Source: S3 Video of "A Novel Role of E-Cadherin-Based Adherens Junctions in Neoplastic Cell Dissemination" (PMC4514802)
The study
The authors seed transformed rat epithelial cells of the IAR series sparsely onto a confluent monolayer of non-transformed IAR-2 rat liver epithelial cells in glass-bottom dishes. They film how the two cell types interact and test what the adhesion protein E-cadherin does in this.

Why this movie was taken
It is part of the basic description of how one transformed line, IAR-6-1 (transformed with dimethylnitrosamine; expresses E-cadherin but not N-cadherin), behaves on the monolayer. No inhibitor or mutant is used. Green is EGFP, expressed by the IAR-6-1 cell; red is mKate2, expressed by the IAR-2 cells. Both label whole cells and do not report junctions. Single panel, live confocal imaging, green and red combined; each frame is the top slice of a Z-stack, so lower levels are not shown. The printed clock is in minutes, 0' to 490', which over 99 frames is about 5 min per frame. No scale bar is visible in the frames supplied; time since seeding is not stated.

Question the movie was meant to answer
What do the shape, edge and position of a transformed cell do over time on a monolayer of normal epithelial cells?

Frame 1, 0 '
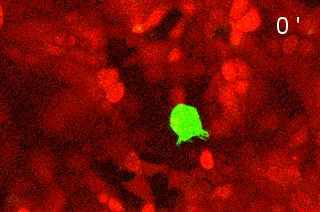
A lone IAR-6-1 cell, transformed but still making E-cadherin, is sitting on a sheet of normal IAR-2 liver epithelial cells. In epithelia generally, E-cadherin links neighbours through catenins to a circumferential actin belt, which steadies their edges and restrains protrusion, while a migrating cell uses actin polymerisation to push its edge out and new adhesions to hold it there. That brake is weakened in this line: in ordinary IAR-6-1 cultures the marginal actin bundle is lost and E-cadherin forms radial, unstable junctions (PMC2779654). The movie asks what such a cell does on a living substrate: does it settle and join the sheet, crawl over it, or work its way in? EGFP and mKate2 fill the cells, so they show outline and position but not whether junctions form.

At the start the IAR-6-1 cell is compact and only weakly spread, but already asymmetric. Its far side is smooth and rounded, while the opposite side puts out two tufts of fine, ragged processes with a frayed margin between them, probably actin-driven filopodia and small ruffles testing the IAR-2 surface. Whether this is a leading edge or retracting strands left by earlier movement, one frame cannot tell. The IAR-2 cells vary widely in mKate2; the dim patches could be weak expressors or cells below this top slice, so they need not be gaps.

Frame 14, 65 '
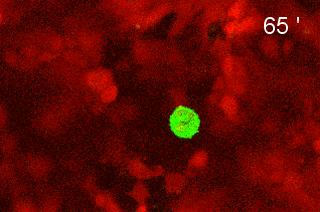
The IAR-6-1 cell first probes the IAR-2 surface, then abandons its protrusive edge and rounds up. For about 45 min it keeps rebuilding ragged processes on the same side, with one brief withdrawal at 35' from which it recovers within 5 min. It stretches toward the nearby bright IAR-2 cell by 20-30', then falls back, which favours an active edge over strands left by earlier movement. Yet the cell ends about where it began, so its protrusions probably gain no lasting hold.

Between 45' and 55' the processes vanish, and by 65' the cell is nearly circular with a thin, dark, EGFP-poor streak across its middle. Such rounding could be mitotic, with chromosomes excluding EGFP, because cells entering mitosis generally dismantle adhesions while cortical actomyosin and osmotic pressure make them spherical. The streak is weak support, though: other EGFP-poor patches share the cell, one was already visible before rounding at 15-30', and EGFP is close to saturation until 50', so internal structure could have been hidden. A contractile episode, detachment or stress remain equally possible, and only division would settle it. The monolayer also blurs, so a focus shift upward may hide processes still attached below.

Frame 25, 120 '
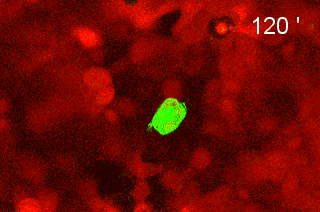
The IAR-6-1 cell recovers from rounding and becomes protrusive again, without visibly dividing. It stays nearly spherical through 80', but by 85' it throws out ragged processes on several sides, probably actin-driven probing with no settled front. These tufts then become fewer: by 110' they persist mainly at two opposite ends, and by 120' the body is an elongated oval with smooth flanks and only small remnants at its ends. Probably contractile cortex now restrains the flanks while the two ends compete, giving an axis but not yet a clear leader.

The cell has shifted by about half its diameter toward the bright IAR-2 pair, so the renewed protrusions may grip somewhat better, though it still sits compactly in the top slice.

Mitosis now looks unlikely: one cell re-emerges and the dark streak is gone by 75'. Temporary loss of adhesion or a contractile episode fits better, although aborted division or a hidden daughter remains possible. By 120' the EGFP-poor patches lie around a brighter centre and carry signal in the mKate2 channel, so they are probably internal compartments. Engulfed IAR-2 material or autofluorescent lysosomes could both give this. The small EGFP body passing at 90-100' is too small and too distant to be a daughter cell.

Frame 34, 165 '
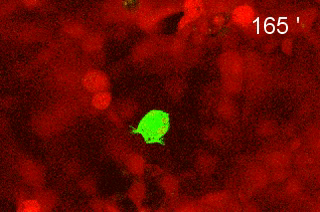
The IAR-6-1 cell resolves the contest between its two ends: one becomes the front and the cell begins to crawl. Both ends still carry processes at 130', but by 135' the opposite end is smooth. The winning end draws out into a neck with a forked tip by 140'. The neck then shortens and widens as the body advances, and by 165' the cell has shifted about half its diameter along this axis. This suggests that the tip gripped well enough for cortical contraction to pull the body after it, though the dyes cannot show whether cadherin or matrix adhesions hold it.

The front does not stay single: by 160-165' it has split into two separate processes, perhaps competing anchors. The path now passes beside the bright IAR-2 pair, so attraction to that pair looks less likely.

Nearby, a bright IAR-2 cell separates into two bodies by 140' and fades from this slice by 150'; division followed by flattening is possible, as is fragmentation.

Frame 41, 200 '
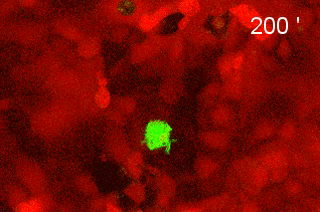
The IAR-6-1 cell loses its settled front and turns, advancing only about a third of its diameter. Both leading processes keep branching until 175', but by 180' the one on the flank has mostly withdrawn while its partner broadens into a notched lobe. This favours competing anchors, one of which let go. The lobe is then drawn in, and from 195' fresh processes grow from the neighbouring corner and the previously smooth flank, reaching furthest by 200'. The EGFP-poor patches, which carry signal in the mKate2 channel, stay near that flank, so the cell probably reassigned its protrusive site rather than rolled.

The body also becomes smaller and squarer, with a rougher outline. Contraction between several attachment points could explain this, but the IAR-2 cells look sharper too, so a lower focal level may contribute; insertion into the sheet is not shown.

In the bright IAR-2 pair, the larger cell fades by 180', and at 190' a chain of small fragments lies where it was, suggesting that it blebbed or broke up. Its partner stays smooth and bright and becomes teardrop-shaped, with a small bead at its tip that may be a remnant of the lost cell rather than its own bud.

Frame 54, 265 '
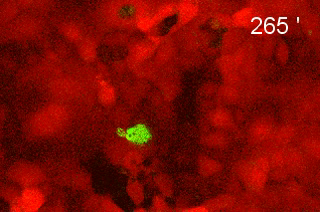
The IAR-6-1 cell changes its front again and resumes its earlier course, crawling roughly two-thirds of its diameter across the sheet. At 210-220' processes pull out opposite ends of the body; by 230' one end is smooth and the other bears a branched process, and the body moves that way. The late turn at 195-200' therefore cost it little ground. Even after this process disappears by 245' the advance is kept, so the cell probably held some grip, perhaps below this slice.

From 255' the cell's profile shrinks and its EGFP turns dimmer and mottled. The dimming partly lifts at 260' before returning at 265', which fits a changing height of the slice through the cell's top better than steady vacuolation or shrinkage; insertion into the sheet is not shown. By 265' the cell carries a hollow-looking knob on a narrow neck at the leading side, either a bleb or a curled protrusion.

Beside it, the teardrop-shaped IAR-2 cell keeps a smooth outline, while a small round body sits at the end of the thin stalk from 210' and fades by 265'. The body is probably debris from the lost neighbour, still tethered, though a detaching bleb remains possible.

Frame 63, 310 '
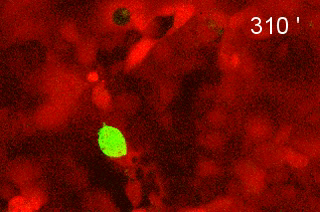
The IAR-6-1 cell completes its crawl on a broader front, then stops protruding and compacts. By 270' a ragged margin with two tufts has replaced the knob, and the body moves toward it by most of a diameter. Most of the advance comes before 280', and the cell has almost stalled by 295'. The tufts spread to both corners of the front at 290', then withdraw. By 310' only a short spike remains on a smooth oval, so cortical contraction has probably again overtaken actin-driven protrusion. The corner at the rear, beside a brighter IAR-2 process, could be a residual attachment, but the dyes cannot test this.

EGFP becomes bright and the profile enlarges again, so the dimming at 255-265' was reversible and a changing height in the slice explains it best. The profile is still smaller than at the start, so a slower change in height or shape is not excluded. The cell still sits above the sheet, beside an mKate2-poor patch, with no visible insertion.

The small round IAR-2 body reappears by 285' beside the smooth, bright IAR-2 cell. It had therefore probably only left the slice, and nothing here shows that its neighbour is itself breaking up.

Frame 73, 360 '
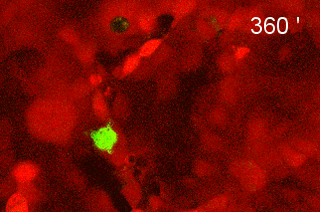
The IAR-6-1 cell releases its rear and starts probing again, but gains only about a quarter of its diameter. A ragged tuft reappears on its free flank by 320', while the pointed rear corner persists to 325' and is gone by 335'. The body then rounds, which supports that corner having been a residual attachment whose release let cortical tension pull the cell compact. Processes keep renewing on the free flank, and by 360' others project from two more sites. Again there are several candidate fronts and no winner, so protrusion is probably outpacing stable grip. The profile is smaller, but given the earlier reversible change this need not mean shrinkage or insertion.

The IAR-2 sheet is also changing: a broad neighbour beside the free flank becomes a large, diffuse disc by 345-360', perhaps swelling, doming or rounding. Farther off, a bright spindle-shaped IAR-2 cell lengthens and is waisted into two lobes by 360'; division, squeezing or fragmentation are all possible.

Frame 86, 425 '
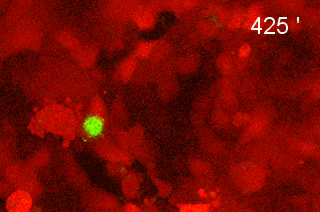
The IAR-6-1 cell settles on its free flank as the front, crawls about two-thirds of its diameter, then rounds up again. The competing processes give way to a tuft on that flank by 370', which broadens into a ragged margin by 380' and narrows to one corner by 390'. Most of the advance falls between 370' and 405', after which the cell stalls, apart from a short-lived process on the opposite side at 410-415'. By 425' it is round, smaller and mottled, with only fine remnants and specks at its edge, so contraction has probably overtaken protrusion once more. Insertion is still not shown.

The broad IAR-2 neighbour changes more drastically. It contracts from a disc to a sharp-edged spindle of about half the area by 415', with one end reaching almost to the IAR-6-1 cell. It is still smooth at 420', yet by 425', within one 5 min step, it is knobbly and surrounded by small round bodies. This abrupt blebbing suggests apoptosis, with retained mKate2 arguing against wholesale lysis, though non-lethal blebbing is possible. Its earlier disc stage may therefore have been rounding before death. The IAR-6-1 cell lies beside it, but proximity does not establish cause, especially as other IAR-2 cells fragmented farther away.

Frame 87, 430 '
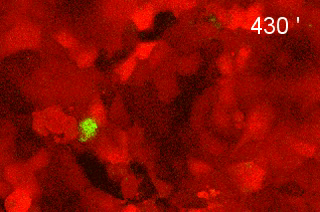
The IAR-6-1 cell breaks its rounded state within one 5 min step and starts pushing out again on the side where only EGFP specks remained at 425'. A short, blunt lobe now projects there, between the dying-looking neighbour and the mKate2-poor patch, and the body has shifted about a quarter of its diameter that way. Those specks may therefore have marked fine processes still in place, from which protrusion resumed. The EGFP is coarser and dimmer and the outline rougher, but the IAR-2 sheet is also sharper, so a lower focal level could be revealing a lobe already present. Neither its texture nor its position beside the gap shows insertion or death.

The IAR-2 neighbour loses most of its small peripheral bodies and becomes a cluster of larger rounded lobes that still hold mKate2. Some blebs may have retracted or merged, others detached. This keeps apoptosis likely but unproven, and one lobe now nearly touches the IAR-6-1 cell.

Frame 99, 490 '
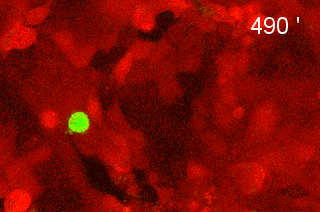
The IAR-6-1 cell briefly engages its IAR-2 neighbour, then lets go and rounds up. At 435' it reaches the neighbour with processes at two points, and by 440' its ragged margin lies flat along it. The body moves about two-thirds of a diameter toward it by 460', while the contact narrows to a small tuft, then a thread at 470', and is gone by 480'. The cell then drifts back by about a quarter of its diameter, as if released from tension, and only a fine tuft remains at 490'. Transient E-cadherin adhesion is possible, since IAR-6-1 cells in ordinary culture also make and break such contacts over hours (PMC2779654), but the dyes cannot show it here. EGFP turns bright and even again, further evidence against death.

The IAR-2 neighbour reabsorbs or loses its lobes and is a smooth oval by 440'. Its profile then falls by about 40% in a single step to 445', and by 490' it is a small round body with less than a third of its area at 420'. It stays sharp-edged and bright in mKate2, which fits condensation of a dying cell better than sinking below the slice. The fast smoothing alone does not tell, because blebs generally can also be drawn back as their cortex reforms (PMC4632591).

Over 490 min, the IAR-6-1 cell repeatedly protruded, crawled, switched fronts and rounded, without visible stable integration or insertion.

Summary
A transformed IAR-6-1 cell crawls over a living IAR-2 sheet, probably through a repeated contest between actin-driven protrusion, grip and cortical contraction. It probes with ragged processes, then rounds up at 55-80' without visibly dividing. Protrusions return on several sides by 85' and reduce to two ends by 120'. One end wins, and the cell begins to crawl at 135-165'. Its front then splits and turns aside at 170-200', but the cell soon resumes its earlier course and advances until it compacts by 310'. A rear corner releases by 335', new processes compete, and the cell advances again at 370-405' before rounding at 425'. It touches an IAR-2 neighbour that has just blebbed at 435-470', separates by 480' and ends nearly spherical. The IAR-2 sheet also remodels, with some cells rounding or fragmenting. E-cadherin expression alone evidently does not ensure visible integration within 490 min; in ordinary IAR-6-1 cultures, too, E-cadherin contacts are unstable and often break (PMC2779654). EGFP and mKate2 show neither junctions nor forces, so the mechanisms are inferred.

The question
Partly answered. The cell alternates between compact, tufted and nearly circular shapes, never spreading flat in the imaged slice. Its edge is unstable: processes form, branch, withdraw and reappear elsewhere (0', 165', 265'), then almost disappear (425', 490'). Its position changes in bouts, with a net displacement a little under three starting diameters after allowing for slight drift of the sheet. This is therefore migration, not merely wobbling in place. Its profile also falls to about 40% of the starting area, through rounding, a change of height in the slice or real shrinkage. These points are clear for one cell in the top slice only. In a side-view companion movie, an IAR-6-1 cell keeps a tall body above the sheet while a flat pseudopod spreads beneath it, so a compact top slice cannot exclude contacts or early invasion below. One cell cannot establish typical behaviour either: in another companion movie, migrating IAR-6-1 cells are elongated and fibroblast-like.

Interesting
1. Net travel stays largely in one direction despite repeated front switching. The cell may retain a hidden polarity, follow the sheet's topography or adhesive differences, or simply have wandered that way. The net direction is clear, the cause unknown. Track many cells against monolayer landmarks, with full Z-stacks and a polarity marker.

2. The cell rounds at 55-80' with a transient EGFP-poor streak, then recovers as one visible cell. Contraction or lost adhesion is more likely than aborted mitosis, because EGFP-poor patches were present before rounding and later rounding recurs without a streak. Some patches carry signal in the mKate2 channel and travel with the cell until about 235'. They could be engulfed IAR-2 material or autofluorescent lysosomes. Histone and myosin reporters would test the first point, a lysosome dye and an unlabelled monolayer the second.

3. The IAR-2 neighbour, smooth at 420', blebs violently at 425-435', smooths by 440', then shrinks to a small, bright round body by 490'. Apoptosis with condensation fits best, but recoverable blebbing or movement out of the slice is possible; my confidence in death is moderate. Caspase and membrane-integrity dyes would test this, and monolayers without IAR-6-1 cells would show whether the transformed cell matters.

